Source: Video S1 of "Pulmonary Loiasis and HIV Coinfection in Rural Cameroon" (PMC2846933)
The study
The author describes a 38-year-old HIV-positive man with a month of breathlessness and fluid around both lungs. Fluid was drawn from the pleural space by needle (diagnostic thoracentesis) and examined for cells and other contents. The paper discusses diagnosis and treatment options.

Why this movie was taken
It records the direct microscopy of the fresh pleural aspirate, under low power. The paper identifies the worms in this fluid as microfilariae (larval stage) of the filarial nematode Loa loa, from the morphology of a separate Giemsa-stained smear. No stain or fluorescent marker is mentioned for the fresh preparation. The fluid also contained white and red blood cells, but the paper does not label individual objects in the movie. Single panel: a circular microscope field on a black surround, 320 by 240 pixels, 442 frames. No clock or scale bar is seen in the frames supplied, and the frame interval and exact magnification are not stated.

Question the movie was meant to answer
What can be seen in the untreated fresh pleural fluid, and what do the microfilariae look like and do over time?

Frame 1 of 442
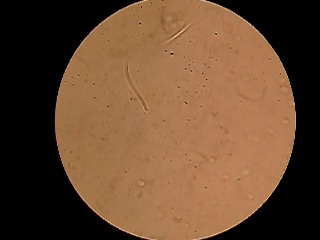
The fluid from this man's pleural space holds living or recently living larval worm alongside host blood cells; the paper identifies the worms as *Loa loa*. Adult worms normally live in subcutaneous tissue, and females release sheathed microfilariae that reach the blood, circulating by day, when *Chrysops* flies bite; microfilariae away from the peripheral blood generally sequester in lung capillaries (PMC5436873). The pleural space is an unusual site; larvae probably reach it across inflamed or leaky vessels or through lymphatics, though the movie cannot show the route. Nematode larvae bend by contracting longitudinal muscle on one side of the body against a pressurised interior and elastic cuticle, so repeated, changing bends in the untreated fluid would show working nerves and muscle.

At the start, two slender, unstained stretches of worm stand out by refraction, one in a shallow curve and one nearly straight, each much longer than the pale round bodies that are probably blood cells. They may be two larvae, or two in-focus parts of one larva whose middle lies out of the focal plane. A fainter U-shaped thread could be another larva at a different depth, or only a fibre. The different postures fit flexible bodies, but a single frame cannot separate active bending from a resting or dead shape. Sheath and nuclei, which help identify the species on a stained smear, are not resolved here.

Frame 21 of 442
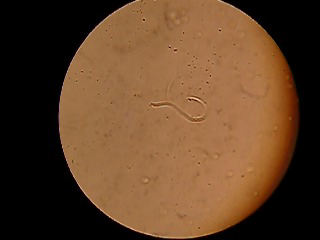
A living larva is thrashing by active muscle contraction, settling the question left open at the start. The two stretches join within a frame into one body, so they are one larva. It passes from a shallow curve through an S, a tight hairpin and a hook to the current open loop, with large changes every few frames. Its body bends opposite ways at the same moment while one end stays put, which flow past a limp body could hardly produce; contraction on opposite sides of the body, opposed by internal pressure and cuticle, would. Nearby particles never shift, even where the body sweeps across them, so most are probably stuck to glass or lie at another depth and say little about flow.

The bends travel. The turn that makes the hairpin starts about a quarter of the way along the body and reaches about two-thirds within eight frames, always moving away from the held end. That is an undulatory wave, with muscle probably activated in successive stretches.

The held end stays almost in place while the rest lashes around it, so the larva makes little headway. That end is probably stuck to glass or debris, though the movie does not show what holds it. The faint U-shaped thread has not moved; it could be an inactive larva or just a fibre.

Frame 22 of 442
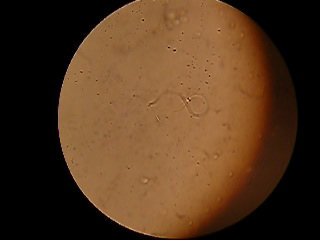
Within a single frame the larva has thrown its free part into a nearly closed loop, and its body now seems to cross itself. The section leading from the anchored end, a gentle S before, has risen into an arch. Opposite bends one after another along the body suggest that muscle is shortening on one side in the arch and on the other in the loop, while the cuticle and internal pressure keep the body from kinking. So large a change in one frame, in opposite senses along one body, points again to strong active contraction.

The anchored end has barely moved, so this stroke also yields no travel. The larva has become fainter and a short, separate-looking piece lies below the arch; it is probably the free end, joined by a stretch outside the focal plane, though motion blur or frame blending could also break up the outline. The U-shaped thread remains still, partly hidden by uneven lighting.

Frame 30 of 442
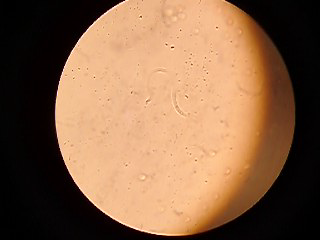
The larva tightens its loop, uncoils it and throws its free part outward, then draws it back, so the thrashing is a cycle of coiling and release. The loop shrinks to a small coil close to the free end while the arch near the anchored end persists and rises into a tall inverted U. The curl then opens, and the body stretches far from the anchor before its visible limb is bent back nearer by the current frame. Muscle probably holds the arch while contraction nearer the free end relaxes or switches sides; recoil of the cuticle may help the uncoiling.

The short piece beneath the arch vanished as the loop tightened, and another appeared briefly at full reach, supporting my reading of such pieces as the moving free end. Gaps in the outline now probably reflect fast motion, defocus and bright light rather than a broken body. The anchored end still holds, so there is no net travel, and the U-shaped thread stays inert.

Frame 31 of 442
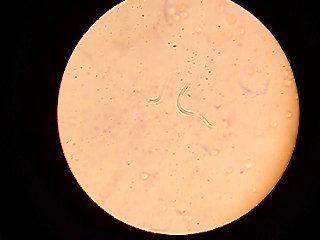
The larva reverses the curve of its body near the anchored end and drives its free end outward again, so its longitudinal muscle is switching sides along almost the whole body. The section that rose steeply from the anchor now runs sideways before turning up, while the broad arch has faded into a faint slope whose probable peak lies nearer the free limb. That limb has a deeper C and then a counter-curve to its tip. A fresh bend at the anchor with the older arch displaced outward fits the tailward wave of the earlier strokes, though this one step does not prove it. The link between the two clear segments is still lost, probably to defocus or motion blur.

The whole field shifts together slightly; relative to nearby debris the anchored tip holds, so this is still bending without travel. With the shading gone, the U-shaped thread shows the same curve as before, which again suggests an inactive larva or a fibre.

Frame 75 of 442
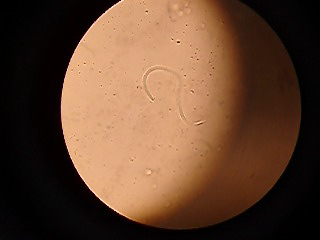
The larva keeps bending to both sides of its body without tiring or travelling, so its nerves and muscle are still supplied and working in the untreated fluid. Soon after the last note its whole length comes into focus as one unbroken hook, about three-fifths as long as the field is wide, which again shows a single larva. The free end tapers to a fine point and is probably the tail, making the held end probably the head, though no internal landmarks settle this.

The body then swings its middle across to the far side of the anchor, doubles back near its tail, makes a wide loop, stretches out in shallow waves, and now forms a broad arch with a counter-curve toward the tip. The arch beside the held end returns repeatedly but gives way to an opposite bend between times, as expected if opposing muscle bands alternate. Followed frame by frame, a turn passes outward along the body as the loop opens, and a dip does so as the body stretches out. Bends thus keep running from anchor to free end.

Relative to nearby debris the held end stays put, so the strokes bring no progress. The U-shaped thread keeps its shape until shadow hides it.

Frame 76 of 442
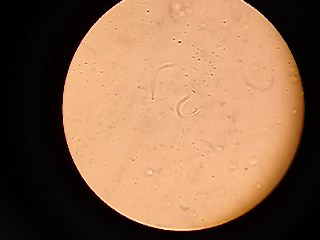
The larva deepens the bend in its tail half and straightens its anchored half, so muscle is switching along the body within one frame step. Beside the held end, the rounded arch of the last frame has flattened into a steeper, straighter limb, as expected if muscle on the inner side of that curve relaxes or the opposite side shortens. Near the free end, the shallow terminal hook has become a tight C with the tip drawn back toward the anchor. That curve faces the same way as before but takes in more of the body, so contraction has probably strengthened and spread on that side.

The stretch joining the two clear limbs is lost again, probably to fast motion or defocus. The arch seems displaced tailward, as in earlier strokes, but the C extends away from the tip, so this single step does not show the wave cleanly. The held end barely moves. With the shadow withdrawn, the U-shaped thread reappears in its old curve, with no sign of activity while it was hidden.

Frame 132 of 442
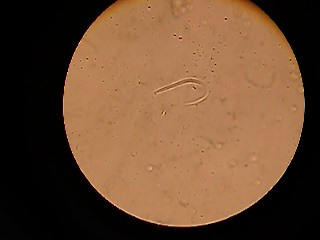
The larva sends bends from its held end toward its tail and swings its body right around that end, so the end is probably pinned at a point where it can pivot. After an arch, a dip forms beside the anchor and runs outward from about a fifth to half the body length in three frames, with an oppositely curved arch ahead of it. Successive muscle stretches are probably being switched on in turn. The body then lies almost flat, curves down into an S, leaves on the opposite side and hairpins back past the anchor. There its free end stays curled in almost one spot for about nine frames while the middle straightens and bows; it may be briefly caught, or simply held curled. The free part then winds into a ring of about one turn, and finally opens into a broad hook. Strong one-sided contraction over a long stretch would make the ring.

The anchored end keeps its place among the debris, so this work still brings no travel. It now looks blunt and thick while the free limb is thinner, supporting head held and tail free, though defocus could exaggerate the difference. A short piece beyond the hook is probably the tail tip, joined out of focus. The U-shaped thread stays unchanged through all this, so it is inactive or not a larva.

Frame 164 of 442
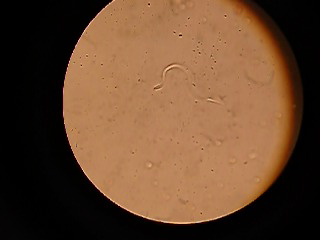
The larva folds sharply near its middle and passes the fold toward its tail, so differing shapes of its two halves are probably stages of a travelling wave rather than independent bending. It first opens the hook into a nearly straight stretch, then curves one way beside the anchor and the opposite way toward the tail. Twice afterwards the anchored half lies almost straight while the tail half folds back, and both times the straight part lengthens over four frames as the fold moves outward, once from about a fifth to nearly half the body length. Muscle behind the fold has probably come to balanced tension, or relaxed so that the elastic cuticle holds it out, while one side shortens at the fold itself. Between these poses, and again now, the anchored half bends strongly, ending in a tall arch with a counter-curve leading to a fine tip.

The held end itself briefly curls into a tiny hook and is now kinked, so its tip can flex or is being bent against whatever holds it. It stays put among the debris. The detached-looking piece vanished as the body straightened, supporting its reading as tail. The U-shaped thread is unchanged.

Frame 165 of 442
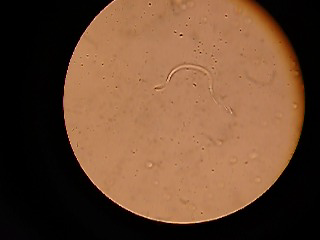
The larva relaxes and widens its arch while the bend shifts toward the free end, probably because shortening on the arch's inner side spreads over a longer stretch of muscle and eases beside the anchor. The narrow arch of the last frame is now a broad one with its crest farther from the held end. The small opposite bend at that end has lengthened, and the counter-curve before the tail has nearly straightened, swinging the tip outward and down.

Simple opening of the arch could shift the crest too, but a lengthening opposite bend behind it fits the anchor-to-tail wave of earlier strokes. In *C. elegans*, the bending wave can be modelled as arising in the head segment and running backward along the body (PMC3391229), the pattern of forward movement, so a larva held by its head would be pushing against its anchor.

The tail tip looks doubled, probably from fast motion or frame blending. The anchor holds and the U-shaped thread is unchanged.

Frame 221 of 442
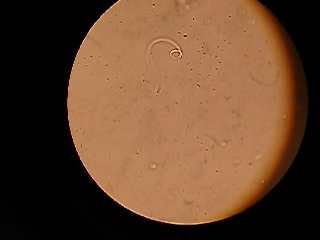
The larva winds nearly its whole length into a compact coil beside the held end, pauses there, then releases it unevenly. First the wide arch moves on toward the tail as an opposite dip grows behind it, and an S follows in the same direction, so the tailward wave continues. The tail half then folds into a narrow hairpin. Next the body curls into a ring, and later into a small knot with overlapping turns, the tightest coiling so far. It holds this knot almost unchanged for about ten frames, its quietest spell yet, so muscle along one side probably stays shortened over most of the body. Now the anchored half has opened into a tall arch while the tail half stays tightly curled; muscle near the anchor probably relaxed first, with cuticle recoil helping to open it.

The tail coil is sharp while the anchored part is faint, and at other moments the reverse holds. The larva is therefore bending through the depth of the fluid, which would let its turns overlap. The held end keeps its place among the debris, so there is still no travel, and the U-shaped thread is unchanged.

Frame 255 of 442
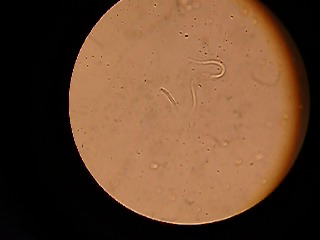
The larva uncoils and then fits three alternating bends into its body at once, so its muscle is probably shortening on one side, then the other, then the first again along its length. The curl first opens into a broad sweep, and the tail half is flung out as a long, straight limb. The whole body then comes sharply into view as an S ending in a small loop, again showing one animal. Next it crosses itself in a loop nearer the anchor while the tail extends straight to a hooked tip. One frame ago the full path was visible: the body dips from the anchor, rises, counter-bends and ends in a tail loop. Now the same path shows as three pieces joined by defocused or fast-moving stretches, with the dip farther from the anchor, the tailward shift of earlier strokes.

The anchored part has swung from rising to descending, supporting a pivot there, while the held end keeps its place among the debris. The U-shaped thread stays unchanged.

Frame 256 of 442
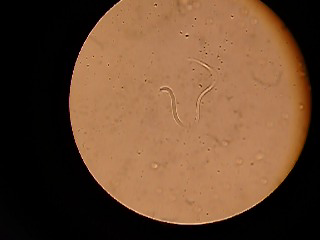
The larva adds a new bend beside its held end while the bends further along persist, so its muscle now seems to shorten on alternate sides in four successive stretches. The anchored part, almost straight a frame ago, now hooks over at the held end and runs on in a longer limb to a deeper dip. The tail hairpin has relaxed into a wider turn, with the tip almost where it was.

The dip appears to lie farther along the body than before. A new bend at the held end with the older dip displaced tailward is what a wave running from anchor to tail would produce, so this strengthens that reading. Hidden stretches and the single step still leave it probable.

The middle and tail pieces now line up as one limb with only a short fading at the turn, supporting my three-piece reconstruction. The held end and U-shaped thread have not moved appreciably.

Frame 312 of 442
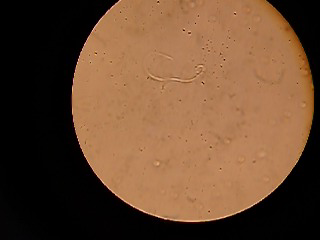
The larva swings its main bend from one side of the body to the other and coils and uncoils repeatedly, so its opposing muscle bands are still alternating strongly. It folds into a tight zigzag, then forms an arch with a curl that becomes a clear loop near the tail. The loop opens into one broad arch, probably as muscle there relaxes and the cuticle recoils. A kink then appears at the held end and grows into a deep U leaving it in the opposite direction. The U gives way to a tight ring, which unwinds as a new dip beside the anchor deepens, and a second broad arch follows. In several of these strokes the new bend starts at the held end and moves outward, one dip going from under a tenth to a quarter of the body length in four frames, so the anchor-to-tail wave is well supported.

Now the visible pieces probably form one large loop: the body rises from the anchor, turns over and runs back across its own anchored part to a small tail curl, though the link is faint. These large bends still bring no travel, because the held end keeps its place among the debris. The U-shaped thread is unchanged.

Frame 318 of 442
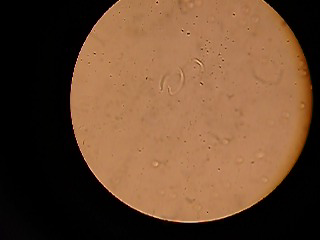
The larva unwinds from a self-crossing loop and packs its body into a tight zigzag, so its muscle probably goes from shortening on one side over a long stretch to alternating sides over short ones. The loop first tightens to a near ring beside the held end, then stretches tall and runs on into a dip and tail curl. This pose is more continuous and supports my earlier reading that the body crossed its own anchored part.

After one faint, probably fast or defocused step, the body collapses into narrow folds with nearly parallel limbs. These now open into rounded bends: the body probably rises from the anchor, turns down, makes a deep U and rises to an arched tail. Reduced contraction and cuticle recoil could both widen the folds.

The bends widen more clearly than they travel, so these few frames add nothing on the wave. The held end keeps its place among the debris, and the U-shaped thread is unchanged.

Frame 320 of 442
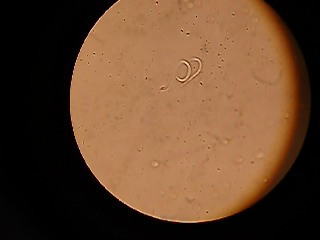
The larva gathers its separate bends into a coil and then shifts that coil away from the held end, so its muscle probably goes from alternating sides to shortening mainly along one side of the free part. The deep U and arched tail of the last frame are replaced by one tall arch that rises from the anchor, with a ring of body inside it. One step later the anchored stretch has swung down and leaves almost sideways, faint and with a small kink at the held end, while two nested C-shaped turns stand out sharply beyond it. The near end probably flexed the opposite way as the rest stayed curled, again showing local control of tone.

The join between the two turns is unclear, so I cannot tell whether the coil kept its direction or rewound the other way. Nor can wave direction be read from it. The held end keeps its place, and the U-shaped thread is unchanged.

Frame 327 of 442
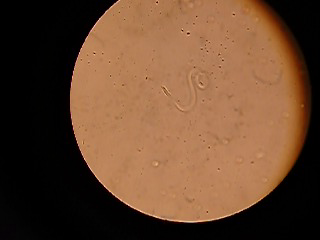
The larva sends another bend down its body from the held end toward the tail, sharp enough to follow at every step. The two turns first join into one continuous coil. A shallow dip then appears beside the anchor and, over successive frames, deepens into a broad U whose lowest point moves from about 5% to about 20% of the body length from the held end. Meanwhile the oppositely curved coil gives up body length to the U, shrinking to an arch with a small curl at the tail. Muscle on one side probably shortens in the U while the opposite side stays shortened in the remaining coil, the switch between them moving tailward as nerves activate successive stretches.

This repeats the earlier anchor-to-tail strokes, though the coil's unwinding could contribute to this one. If the held end is the head, this is the forward-moving pattern of other nematodes. The near end has pivoted to point steeply down, but its tip stays put, so the wave again gains no ground. The U-shaped thread is unchanged.

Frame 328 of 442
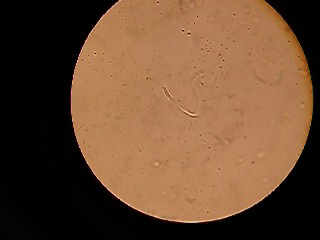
The larva straightens its anchored half, opening the deep U of the last frame into one long, shallow curve, so the muscle that held the U has probably eased and the elastic cuticle is helping to spread it. The body now leaves the held end in a smooth slope, its lowest visible part farther from the anchor than before. That continues the tailward shift and fits the travelling wave, but simple opening of the U would move its low point the same way, so this step adds only modest support.

The tail half is no longer clear, probably because it is moving fast or has left the focal plane. The faint S and curl match the previous pose almost exactly, so they are probably leftover image from frame blending, though a defocused tail still coiled there is possible; the tail's bending therefore cannot be read.

The held end keeps its place among the debris, and the U-shaped thread is unchanged.

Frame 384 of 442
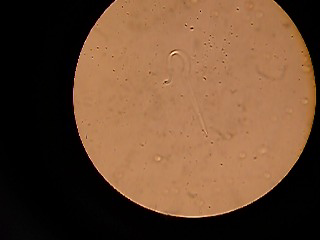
The larva alternates arching and folding back on itself, then flings its tail half out almost straight, so its muscle is still switching sides. It rises from the held end into an arch with a hooked tail, and the crest moves outward along the body as a small opposite bend grows beside the anchor. The arch opens, and the tail half straightens into a long, finely tapered limb. Next the body doubles back across itself, with a tapered end, probably the tail, reaching past the anchor. The anchored half then slopes down while the tail probably forms a narrow hairpin.

Now the body leaves the anchor through a small hook, turns over a tight arch and runs out in a long limb to a fine tip. Muscle probably shortens strongly inside that arch, while balanced or relaxed muscle lets the elastic cuticle hold the tail half straight. The taper again supports tail free, head held.

The held end moves only with nearby debris, so there is still no travel. The arch strokes again ran from anchor to tail, and the U-shaped thread is unchanged.

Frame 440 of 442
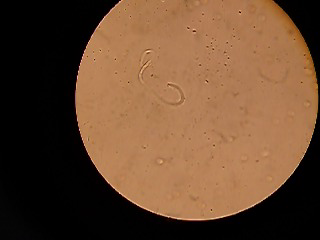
The larva stays active but slows for a while, holding one coil before it bends freely again. It first folds its long free limb into a narrow hairpin, then extends nearly straight from the held end to a small curl at the tail, probably as muscle eases and the elastic cuticle straightens the body. It bends again, winds tightly into a small ring beside the anchor, and keeps that ring for about nine frames while the tail end reaches away out of focus. Muscle along one side probably stays shortened in the ring meanwhile. The held end at times shrinks to a dark dot, as if seen end-on, and the tail curl at times blurs, so the larva works steeply through the depth of the fluid.

After release, a fold near the anchor moves outward. Now the body probably forms one open spiral: it turns round in a C beside the held end, continues the same way through a faint stretch, and folds over at the tail. A shared direction of curvature suggests that muscle is shortening mainly along one side of nearly the whole body, though the tail's path is uncertain.

The held end shifts only with the debris, so the effort still produces no travel. The U-shaped thread never moves, leaving one larva confirmed alive here.

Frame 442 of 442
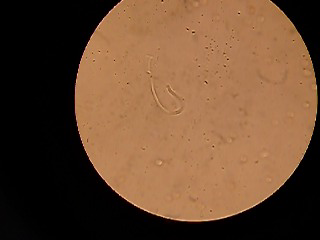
The larva carries its main bend away from the held end in its final stroke, so muscle is probably easing beside the anchor while shortening continues farther along. The C there opens as the near limb straightens and slopes outward, and the turn moves farther from the held end over two successive steps, becoming a deep, narrow U. This again fits an anchor-to-tail wave, though straightening of the near limb would push the turn outward too, so support is modest.

The faint middle stretch sharpens into one unbroken limb, confirming the path I proposed for the spiral. The tail fold narrows to a close hairpin, then fades at its tip, probably through defocus or rapid motion.

The held end keeps its place among the debris and the U-shaped thread is unchanged. The recording thus stops mid-stroke: this larva is still strongly motile in untreated pleural fluid, but makes no headway while tethered.

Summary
One *Loa loa* microfilaria stays alive and motile in fresh pleural fluid throughout the movie. Times are frame numbers, because the frame interval is not given. At frame 1 its posture could be resting; by frame 21 large, opposite and changing bends along one body show active contraction. Longitudinal muscle probably shortens on one side at a time, working against internal pressure and an elastic cuticle that helps re-extend the body. Bends form beside one held end and travel toward the free, finely tapered end in stroke after stroke (8–16, 81–84, 147–150, 163–167, 299–303, 322–328), at very roughly 5–10% of the body length per frame. Up to four alternating bends fit on the body at once (255–256), whereas long one-sided contraction would give the coils and rings. Movement is not even: tight coils are held nearly still for about ten frames (204–213, 417–425). The held end, probably the head, stays put to within about one body width and acts as a pivot, so bending produces no net travel. The larva is still bending strongly at frame 442. A faint U-shaped thread never changes shape.

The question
The movie answers this partly. It clearly shows a living, slender, unstained larva about three-fifths as long as the field is wide and far longer than the round bodies that are probably blood cells, with one finer, tail-like end (whole body sharp at frame 38). It arches, hairpins, coils and uncoils to the end, with quieter spells. It does not show free swimming, because one end stays held. The sheath and nuclei are unresolved, so species identity rests on the paper's stained smear. Round bodies cannot be sorted into red and white cells. The surrounding particles never shift even where the larva sweeps over them, so most are probably stuck to glass or at another depth. Only one larva is confirmed, so the movie gives no measure of worm number, nor of how larvae reached the pleura.

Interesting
First, one end stays fixed while the body pivots around it. The sheath or head may stick to glass, fibrin or debris; sheathed *Brugia* microfilariae can bind host endothelial cells, aided by complement (PMC5436873), so a surface bond is plausible. I am confident of the tether, but not of its cause, and the taper only makes it probable that the head is held. High-magnification views of that end, fresh mounts on non-stick glass and lectin labelling of the sheath could test this.

Second, the bends run from held end to tail. In *C. elegans* the bending wave can be modelled as starting in the head and running backward (PMC3391229), so this could be forward swimming cancelled by the tether. I am confident of the direction in the strokes that stay in focus, and found no clear stroke the other way, though tilt and defocus hide some. Whether it would drive travel needs fast, calibrated video of untethered larvae.

Third, the U-shaped thread stays inert near a thrashing larva. It could be a dead or inactive larva, suggesting uneven survival in the effusion, only a fibre, or even a mark in the optics, since it keeps its place with every particle in the field. I am sure it is still, but unsure what it is. Moving the slide, refocusing, a viability dye and nuclear staining would identify it.

